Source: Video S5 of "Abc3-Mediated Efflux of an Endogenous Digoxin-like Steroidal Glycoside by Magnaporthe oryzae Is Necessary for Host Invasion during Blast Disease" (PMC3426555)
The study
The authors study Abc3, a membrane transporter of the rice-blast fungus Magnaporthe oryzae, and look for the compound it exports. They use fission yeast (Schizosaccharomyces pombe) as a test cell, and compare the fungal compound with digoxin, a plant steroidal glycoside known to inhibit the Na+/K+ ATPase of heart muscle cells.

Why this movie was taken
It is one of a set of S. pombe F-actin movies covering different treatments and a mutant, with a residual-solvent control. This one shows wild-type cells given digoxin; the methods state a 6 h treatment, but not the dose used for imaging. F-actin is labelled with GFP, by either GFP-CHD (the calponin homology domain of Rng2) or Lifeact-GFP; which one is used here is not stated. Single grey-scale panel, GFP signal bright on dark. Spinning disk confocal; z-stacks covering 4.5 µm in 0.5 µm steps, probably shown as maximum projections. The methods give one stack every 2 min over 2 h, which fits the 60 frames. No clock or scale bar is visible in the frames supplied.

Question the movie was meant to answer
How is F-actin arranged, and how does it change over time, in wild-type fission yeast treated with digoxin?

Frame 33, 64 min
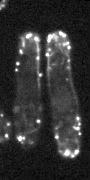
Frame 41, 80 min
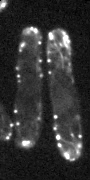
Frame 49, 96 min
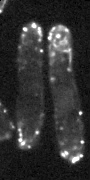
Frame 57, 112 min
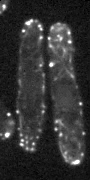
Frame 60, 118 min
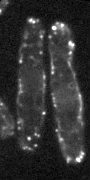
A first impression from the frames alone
Two neighbouring cells lose tip-focused actin at the same time. Seen: from 112 min patches dot both flanks past mid-cell, and by 118 min long beaded cables line the right cell's flanks while tip clusters shrink. The notes put the mid-cell share at about half, up from 37 to 38%. Both cells change within the same few minutes although they differ in length. Inference: the simultaneity favours a shared cause such as accumulated light dose, drug or medium stress acting on Cdc42 through Sty1. An alternative is delayed mitotic entry, because actin normally leaves the tips before ring assembly. Probe fading alone would not move signal to mid-cell.

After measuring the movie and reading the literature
Two drug-treated yeast cells lose tip actin together
In the last minutes of one movie, both of two neighbouring digoxin-treated fission yeast cells lengthen more slowly and lose actin from their tips while a little appears near their middles, much as two untreated cells do before building a division ring, but the movie ends before any ring shows whether they are dividing.

First, what could not be tested: the movie stops after four frames of the change, and there is no ring, spindle or Cdc42 marker. The cause is therefore inferred.

Fission yeast keep actin at their growing tips in interphase and move it to the middle when they enter mitosis. In 2 of 2 full-length digoxin-treated cells, the share of signal in the central half stays near 38-39% through frame 56, then reaches 55% and 52% at frame 60, while tip actin falls by more than half. The final four-frame average is beyond every earlier window in both cells. Some numbers limit this. The absolute mid-cell signal stays within its earlier range, so the higher share is largely tip loss; the clear gain is confined to the central third. At a strict threshold the right cell is marginal. Single early frames came close to or matched the final values and reversed.

Elongation also slows in both cells, from 0.78 to 0.34 and 0.66 to 0.13 pixels per frame, with shallow breakpoints at frames 53 and 54.

In 2 of 2 solvent cells, actin moves from tips to middle within a few frames of each other, although their lengths differ, and rings follow. Simultaneity therefore does not by itself favour light, drug or medium stress. The match with digoxin is partial: solvent cells begin with more mid-cell actin (25-33%), so the right cell's final 32% resembles them before their switch. Centre share and tip loss carry the resemblance. Solvent cells did not measurably lengthen from the first frame, so the growth slowdown has no control.

One calcium-treated cell stays tip-polarised through 61 frames, weak evidence against exposure number alone. One ATS cell looks similar at its end by eye, but the cleaner measurement does not confirm it. Two tef2-deletion cells do not show it by eye.

I put late mitotic entry at about 60% and stress-induced depolarisation at about 25%; Sty1 activation can disperse Cdc42 and depolarise actin (PMC5106388). The relocation is textbook (PMC3224761), and the source reports deferred rings in digoxin. The paper's Figure 5B, matched by eye, shows only the right cell and ends at frame 56, one frame before the shift. What is left as new is small: two long digoxin-treated cells may still make the ordinary switch. Imaging another 30 minutes with ring and spindle-pole markers would decide.

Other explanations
(a) Stress from light, drug or medium acting on Cdc42 through Sty1, about 25%. For: Sty1 activation alone disperses the Cdc42 module and depolarises actin (PMC5106388); growth slows; mid gain is largely tip loss; flank cables and dots. Against: 1 calcium cell stays polarised to frame 61 (mid excess 10-15%), a weak control because dose and treatment may differ; 2 of 2 solvent cells also switch together; late signal is centre-peaked. Not excluded. (b) Ordinary fluctuation, about 10%. For: single earlier frames reach 38.6% (left) and 21.5% (right); right cell marginal at 3x; absolute mid signal within earlier range; only four frames. Against: sustained in both cells, with slowed growth; the cells' earlier fluctuations are barely correlated (0.10-0.16). (c) Artefact, about 3%. For: whole-frame mean is nearly constant while the median rises 27 to 40, suggesting rescaling. Against: sharpness holds, and scaling cannot move signal to the centre. (d) Abortive mitotic entry or other, about 2%; cannot be separated without later frames.

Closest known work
Nearest, opened: PMC3224761, a review: actin sits at cell ends in interphase and relocates to the middle on mitotic entry; SIN activation blocks elongation and disperses actin. What is left as new is only that 2 long digoxin-treated cells appear to do something similar, unproven. PMC7814194 (opened): LifeAct-GFP, mitotic cables extend to the medial region and join the ring; differs in spindle mutant and nuclear displacement. PMC5106388 (opened): Sty1 activation depolarises Cdc42 and actin; differs in engineered kinase or latrunculin. Source PMC3426555 (opened): deferred rings in digoxin. PMC5068959 (abstract only): low latrunculin delays mitotic entry. One search on cardiac glycosides and fission yeast division gave no match.

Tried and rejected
Watershed splitting of the two cells failed in many frames and was discarded for a fitted gap line. First segmentations of the other movies mostly failed; redone for S3, S4 and S7; S6 left to the eye. S4: tip signal fell below its earlier minimum in one segmentation (29-37 vs 36.9), but the cleaner strip shows no mid rise (37.7% vs earlier mean 42.9%) and its summed tips are not clearly lower; its late length rate (0.41 px/frame) shows no slowing, and both are spoiled by a neighbour and a cut edge. S4 is therefore not counted. Diffuse nuclear zone: no division. Absolute lengths not derived, since the figure bar gives implausible sizes for this row.

